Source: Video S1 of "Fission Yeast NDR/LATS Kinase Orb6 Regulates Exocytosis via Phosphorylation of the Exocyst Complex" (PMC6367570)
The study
The authors switch off Orb6 in living Schizosaccharomyces pombe using an analog-sensitive allele, orb6-as2, expressed from its own locus and blocked by the drug 3-BrB-PP1 (30 µM). They ask what Orb6 does in cell growth and shape, and whether this depends on Gef1, an activator (GEF) of the polarity GTPase Cdc42.

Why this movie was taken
It compares cells with and without Gef1 before and after drug addition. Left column: orb6-as2; right column: gef1Δ orb6-as2 (gef1 deleted). Top row: CRIB-3mCitrine, a reporter of active Cdc42 (Cdc42-GTP). Bottom row: Lifeact-3mCherry, a reporter of F-actin. Signal appears dark on a light background. The label "+ 3-BrB-PP1" marks frames after drug addition. Spinning-disk confocal, maximum projections of 11 planes 0.7 µm apart, 25°C; one frame every 5 min, 415 min in total. No clock or scale bar is seen in the first and last frames.

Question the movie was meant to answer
Do cell shape, growth, division, and the distribution of active Cdc42 and F-actin change after Orb6 is inhibited, and does losing Gef1 make any difference?

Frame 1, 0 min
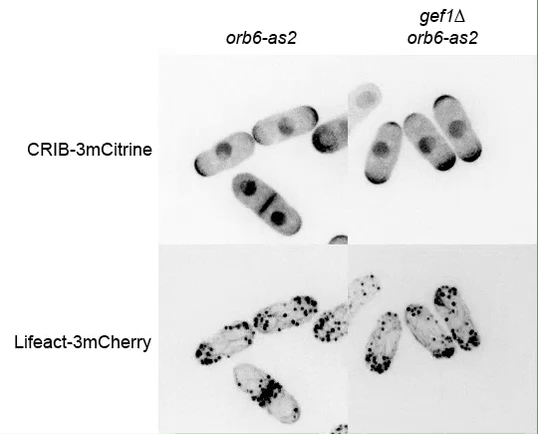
Fission yeast cells are rods that grow at their tips and divide across the middle, and here both genotypes still do this normally, with no drug label yet shown. Active Cdc42 marks where the cortex should grow. In other work, it drives formins to build actin cables that guide secretory vesicles, while Arp2/3-nucleated actin patches carry out endocytosis nearby.

The interphase cells fit that scheme: CRIB caps the tips and leaves the sides almost bare, Lifeact patches crowd the same ends, and faint cables run lengthwise. Caps are often unequal between a cell's two ends, consistent with one-ended growth or competition between tips for Cdc42 regulators. CRIB in the nucleus is a known feature of this reporter, not evidence of polarity there. One orb6-as2 cell is dividing: its two nuclei have separated, and CRIB and actin patches have moved from the tips to the division site, where CRIB forms a band across the cell.

Gef1 loss alone has not abolished tip polarity, probably because the other Cdc42 GEF, Scd1, suffices. Orb6 is known to restrain Gef1, keeping it off the cell sides. Blocking the kinase will test whether Cdc42 activity and actin leave the tips, and whether that requires Gef1.

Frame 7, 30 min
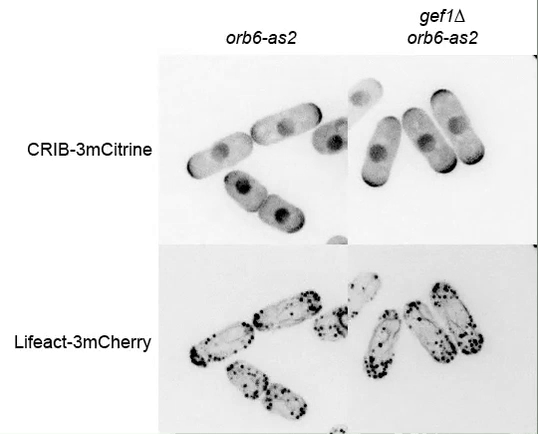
With no drug label yet, both genotypes are still in the control phase. The dividing orb6-as2 cell shifts its polarity from building a septum back to tip growth. CRIB fades from the division site over the first 15 min and returns to the old ends, more strongly in one daughter, so active Cdc42 leaves before the daughters part. Lifeact patches linger at the septum, then spread toward the tips as the daughters cleave and their new ends round up at about 25 to 30 min. This probably reflects glucanases digesting the septum and turgor bulging the new ends. In other work Orb6 supports this separation (PMC5011436), so its success fits an active kinase.

A neighbouring orb6-as2 cell does the reverse: it loses its CRIB cap by about 10 min, then forms a Lifeact arc, probably its cytokinetic ring on entering mitosis.

Interphase cells of both genotypes lengthen briskly, most by about 10% in 30 min, with CRIB and patches kept at their tips, so growth without Gef1 continues.

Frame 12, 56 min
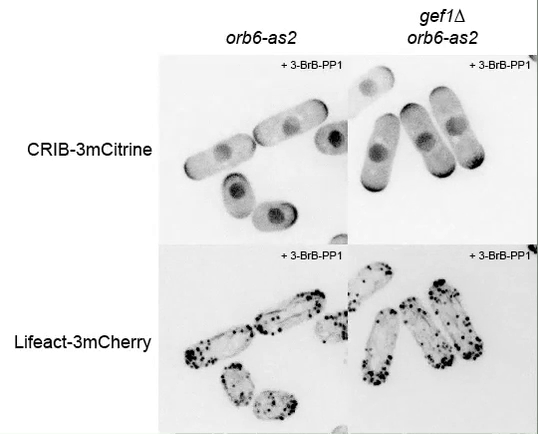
The newborn orb6-as2 daughters finish separating and resume growth at one end only. By about 40 min they pivot apart at their last contact, and CRIB builds into a strong cap at each old end, leaving the new ends almost bare. Lifeact patches follow, leaving the division side for the old ends by about 46 to 56 min. Active Cdc42 thus concentrates before the actin finishes moving, as expected if it directs that rearrangement.

Among gef1Δ cells, the middle one strengthens CRIB at its weaker tip, while its neighbour's cap shifts from one end toward the other. Both tips can therefore activate Cdc42 without Gef1, probably through Scd1, as they compete for regulators.

The drug label first appears at 56 min. CRIB and patches still favour the tips in both genotypes, so a few minutes at most of Orb6 inhibition has not visibly dispersed polarity. Thicker actin cables in one orb6-as2 cell could be an early response, but one frame cannot separate this from normal cable turnover.

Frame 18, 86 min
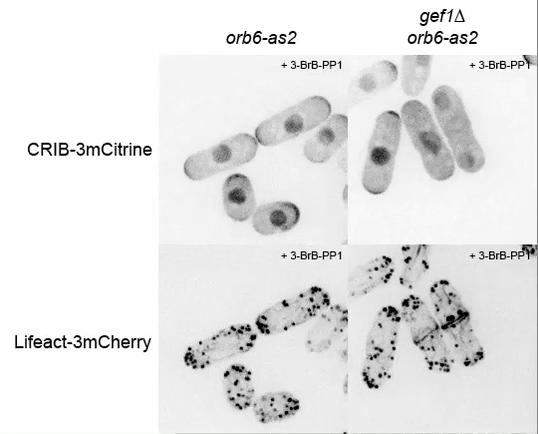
Orb6 inhibition begins to loosen Cdc42 polarity in orb6-as2 within about 30 min, before the actin visibly follows. CRIB caps in the two longer cells pale, and in one short daughter the cap thins and broadens along the shoulders. Lifeact patches still favour the tips: at the daughters' old ends they stay about 1.6 to 1.8 times as dense as over the whole cell, much as at 56 min. Broadening fits Gef1 no longer being kept off the sides, but no distinct lateral CRIB patches are visible yet and bleaching may contribute to the dimming.

Two gef1Δ cells enter mitosis, so their lost caps are not evidence of a drug effect. In one, a Lifeact ring assembles by 71 to 76 min, CRIB leaves the tips by 81 min and two nuclei are apart by 86 min; its neighbour follows with a ring and an elongated nucleus. Ring assembly and nuclear division therefore start despite Orb6 inhibition. The interphase gef1Δ cell still has polar CRIB, weaker at one end but stronger at the other, where patches also gather.

The thick cables noted at 56 min come and go in that orb6-as2 cell, favouring ordinary turnover.

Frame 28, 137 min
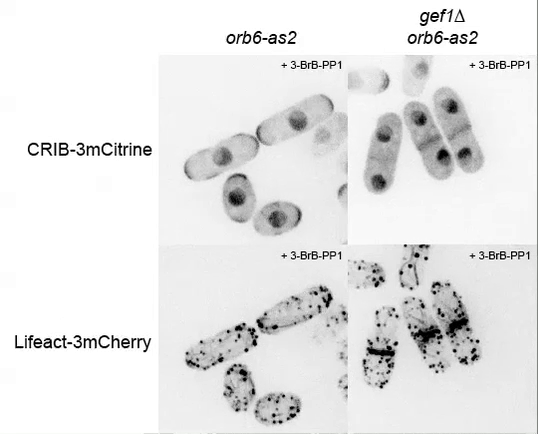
Orb6 inhibition still leaves orb6-as2 cells with tip-directed Cdc42 activity, but that polarity now yields little growth. CRIB persists at both ends of the longer cells, while one daughter's broad cap tightens again toward its old end, so the broadening noted at 86 min was not a steady collapse. That daughter also shows a faint CRIB zone on one shoulder by about 132 min, a first weak hint of lateral activation. Lifeact patches still favour the old ends and only begin to fill the sides, yet all four cells barely lengthen in 50 min. Poorly targeted secretion could explain why polarity no longer drives growth.

All three main gef1Δ cells are now in cytokinesis. The last one loses its caps and assembles a ring by 96 to 101 min, then separates its nuclei by 111 min. In the two earlier cells, CRIB forms a clear midcell band only by about 121 min, well after their rings; in the last, a faint band appears by 137 min. Another activator, probably Scd1, must supply Cdc42-GTP there; the lag fits other work assigning Gef1 the early activation. None has separated, and their busy division state precludes comparing interphase polarity in them; a partly visible neighbour keeps a CRIB cap.

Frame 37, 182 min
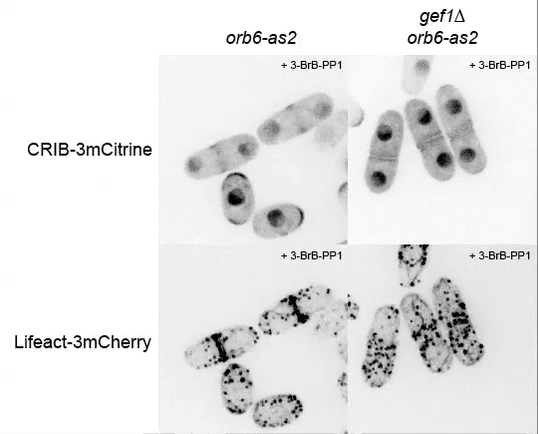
Both longer orb6-as2 cells now divide despite Orb6 inhibition. Their CRIB caps fade and Lifeact rings form by about 157 to 162 min, their nuclei stretch by 167 min and are apart by 172 min. CRIB patches appear on the cortex at the ring by about 162 to 172 min, within about 10 min of ring appearance, against some 30 to 45 min in the gef1Δ cells. This supports Gef1 supplying early division-site Cdc42-GTP.

In the non-dividing daughters, CRIB also appears away from the old end: on one daughter's side, faint from about 147 min, strongest at 162 to 177 min and weaker by 182 min, and at the other's new end. The side patch is the first distinct lateral activation, as expected if Gef1 is released from Orb6 control, though one transient patch is weak evidence.

The gef1Δ rings disappear between about 152 and 172 min, an hour or more after assembly, and Lifeact patches disperse. Paired CRIB lines, clearest in two cells, suggest Cdc42-GTP on both new membranes flanking a closed septum. Daughters remain joined, but too briefly after closure to call separation defective.

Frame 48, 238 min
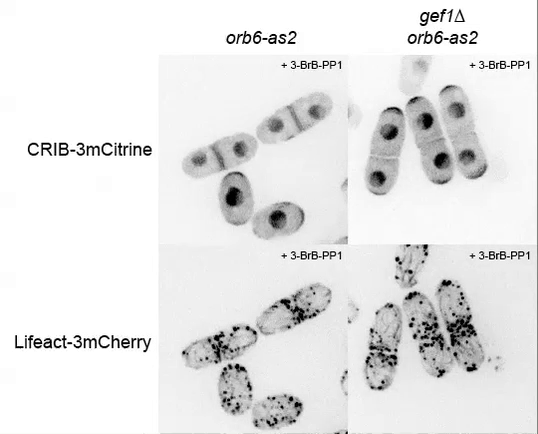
Without Gef1, cells rebuild polarity at their old ends although Orb6 has been inhibited for about three hours. In all three septated gef1Δ cells, weak CRIB caps return by about 213 min and strengthen by 238 min. Lifeact patches follow unevenly, reaching one tip clearly by 218 to 228 min while many stay near the septa. Scd1 probably supplies this Cdc42-GTP. The cells lengthen slightly.

The orb6-as2 daughters keep their old-end CRIB caps, which fluctuate without a lasting loss, but add further side activations: a broad zone on one daughter's flank at 187 to 192 min that persists as a weaker patch to about 218 min, and a faint one on its sister. Patches now spread almost evenly along their sides, and both cells enlarge slightly in width and length. Unrestrained Gef1 could explain this dispersal, but these cells are in another cell-cycle stage than the gef1Δ cells.

The gef1Δ daughters remain joined over an hour after ring loss, whereas the pre-drug orb6-as2 pair separated promptly. Separation now looks defective, so Gef1 loss does not rescue it. Both dividing orb6-as2 cells concentrate CRIB at the septum by 202 min, far more strongly than the gef1Δ cells did, then lose their rings by about 228 min as CRIB weakens.

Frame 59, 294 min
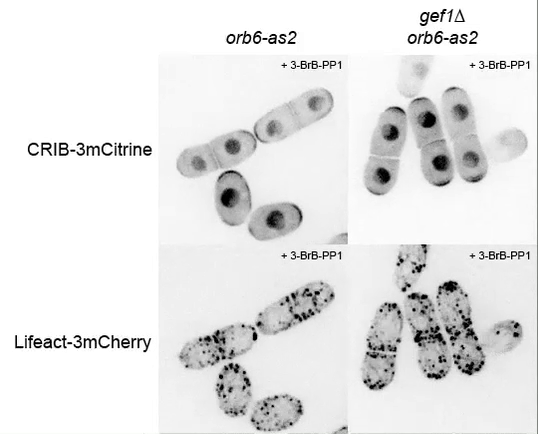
Cdc42 activity leaves the septa of the two dividing orb6-as2 cells and returns to their ends, so they too can restart polarity without Orb6. CRIB is clear at the septum until about 258 min, appears as paired pale lines by 273 min, and is faint by 294 min, when thin caps mark the old ends. Lifeact patches spread from the septum, with a dense cluster at one capped tip. These daughters remain joined over an hour after ring loss, suggesting that prompt separation depends on Orb6 whether or not Gef1 is present.

The older orb6-as2 daughters strengthen CRIB at the old ends modestly. Yet one cap wraps onto the shoulder, with a separate flank patch at about 288 min, patches cover the whole cortex, and both cells swell slightly in width and length, consistent with poorly focused wall growth.

The gef1Δ cells keep compact caps with patches at old ends and septa, but barely lengthen: restored Cdc42 polarity alone does not restore normal growth.

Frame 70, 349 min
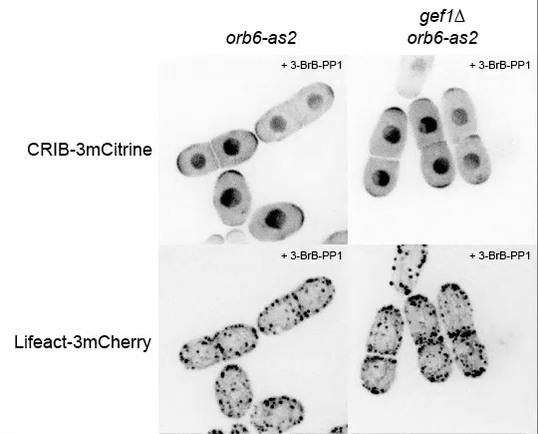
Without Orb6, the newly septated orb6-as2 daughters regain polar Cdc42 activity, and their actin partly follows. In one pair, CRIB builds at both old ends from about 324 min and wraps onto the shoulders. The dense Lifeact cluster seen at one tip at 294 min has gone by 304 min, but across both pairs patch density at the old ends rises from below the cell average to about 1.1 to 1.3 times it, and the sides become sparser than the ends and septum. The older, undivided daughters behave differently: they stay wide and patch-covered but barely enlarge, so their swelling has slowed.

The gef1Δ pairs have somewhat denser patches at old ends, but their sides are about as sparse as in the orb6-as2 pairs. Since they septated an hour earlier, this small difference is weak evidence for a Gef1 role. They too hardly lengthen, so tighter polarity still does not restore growth.

In the third gef1Δ pair, one new end rounds at the septum and carries CRIB from about 309 to 314 min, while by 349 min the old-end caps pale. This may be an early, uneven attempt at separation, but every septated pair remains joined, strengthening the case that prompt separation needs Orb6 regardless of Gef1.

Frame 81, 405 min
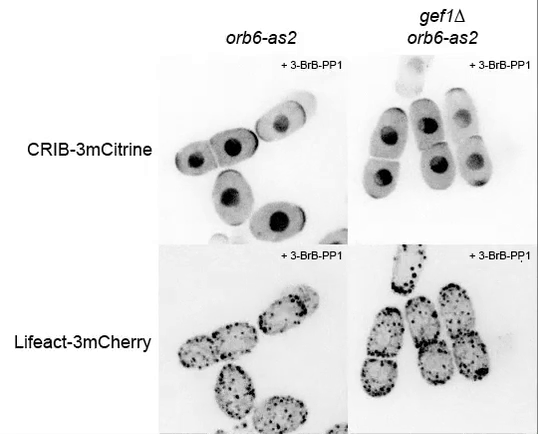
The septum of one orb6-as2 pair now gives way, so separation without Orb6 activity is delayed rather than absolutely blocked. Between 359 and 369 min, well over two hours after ring loss, one daughter abruptly tilts out of focus over its sister. Its blurred Lifeact patches persist, which argues against lysis. Slow septum digestion followed by a turgor-driven snap could explain this, but the pair may still be hinged. The in-focus sister then gathers patches at its new end and shows CRIB at both ends, although the overlap makes the new-end signal uncertain.

In gef1Δ, the new ends of the middle and third pairs bulge unevenly, one daughter of each with CRIB along its new end, while the daughters stay in contact, supporting slow, partial separation there too. In the third pair, one daughter renews its old-end CRIB cap with a dense patch cluster, yet lengthens little.

The older orb6-as2 daughters, patch-covered throughout, widen by a further 5 to 10% without lengthening, one with a stronger CRIB cap and its sister with a paler one. Wall growth thus goes into girth while polar Cdc42-GTP fails to confine their actin.

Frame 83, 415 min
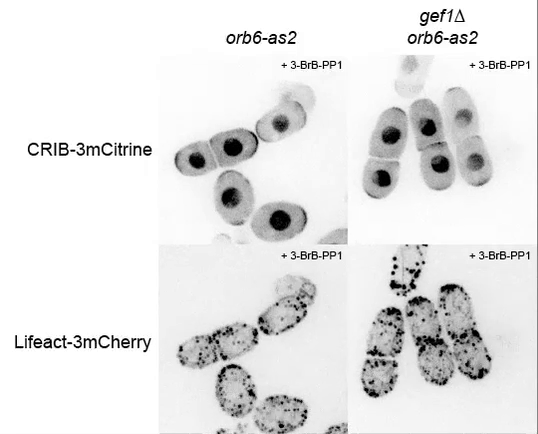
The separating orb6-as2 pair keeps opening: the out-of-focus daughter swings farther around its sister's new end, probably still hinged by a remnant of septum. Its Lifeact patches are visible at 410 min but largely replaced by faint rounded outlines at 415 min, so my argument against lysis is weaker, although defocus could also hide patches. The sister's new-end CRIB fades and its patches disperse, so that polarity was short-lived.

In the third gef1Δ pair, one daughter loses its strong old-end CRIB cap within 5 min and its dense patch cluster spreads along the tip, while its sister packs patches at the opposite old end. Such turnover suggests unstable polarity, but patches still favour tips and septa, whereas in the two wide, undivided orb6-as2 cells they cover the sides.

Neither genotype lengthens visibly. Gef1 loss does not restore growth or prompt separation. Whether it limits actin dispersal and widening stays open: the undivided orb6-as2 daughters are about 28% wider than at drug addition, but the still-joined orb6-as2 pair has widened about as much as the gef1Δ pairs, roughly 10 to 20%, and keeps its sides about as sparse in patches.

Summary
Fission yeast cells stay rod-shaped by confining Cdc42 activation, and the actin it organizes, to tips during growth and to midcell during division. Before drug (0 to 51 min), both genotypes keep CRIB and Lifeact patches at the tips and lengthen by about 15 to 25%. One orb6-as2 cell finishes dividing, separates at about 25 to 40 min and rebuilds caps at its daughters' old ends.

After 3-BrB-PP1 appears at 56 min, elongation slows severalfold in both genotypes. In the orb6-as2 daughters born before the drug, patches still favour the old ends at 86 min but spread along the sides by about 218 min; CRIB caps fluctuate and persist. These daughters, which do not divide again, become about 28% wider by 415 min. Mitosis and ring assembly continue: gef1Δ cells form rings from about 71 to 101 min, the longer orb6-as2 cells by 162 min. After ring loss, CRIB and patches return to old ends in both, but septated daughters stay joined. One orb6-as2 pair snaps open at about 364 to 369 min. Joined pairs of either genotype keep patches mainly at old ends and septa.

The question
The movie answers partly. Orb6 inhibition is followed by little elongation, scattered actin in undivided cells and delayed separation, but cells still divide. Lateral Cdc42 activation is real but modest: transient side patches recur in the undivided orb6-as2 daughters (about 147 to 182, 187 to 218 and 288 min), while CRIB remains largely polar.

Losing Gef1 clearly changes division-site Cdc42: CRIB arrives later and stays much fainter. It does not restore elongation or prompt separation, as reported before for growth (PMC5011436). Protection from widening and actin dispersal is not established here, because the strongly widened orb6-as2 cells never divided, whereas the joined orb6-as2 pair resembles the gef1Δ pairs (each roughly 10 to 20% wider, with similarly sparse sides). Few cells and unmatched cell-cycle stages limit the conclusion. This movie has no drug-treated orb6+ cells, but in a companion movie a wild-type cell lengthens by about a tenth in the drug while neither orb6-as2 strain does, so drug toxicity is an unlikely cause.

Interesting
1. CRIB joins the division site within about 10 min of ring appearance in orb6-as2 cells, but after 30 to 45 min in the gef1Δ cells, where it is also far fainter. Scd1 may be a slower, weaker substitute for Gef1. Moderately sure, since Gef1's early role is known; untested here is whether Orb6 inhibition changes the lag. Time CRIB against a ring marker with and without drug.

2. The pre-drug orb6-as2 daughters do not divide for over six hours after birth, though longer cells enter mitosis on drug. Their outlines reach only about three quarters of the area at which the longer cells divided, so poor growth may keep them below the size threshold, which is sensed as surface area (PMC3956294). Sure of the delay, unsure of its cause. Measure surface area at division, and follow Cdr2 nodes or test wee1 mutants.

3. CRIB caps come and go while cells hardly lengthen, so active Cdc42 seems uncoupled from growth. Orb6 probably also acts downstream, on secretion or wall synthesis: in a companion movie the glucan synthase Bgs4 loses its strong tip signal in the drug with or without Gef1. Fairly sure of the uncoupling. Image CRIB and Bgs4 or exocyst in the same cells to see which leaves the tips first.

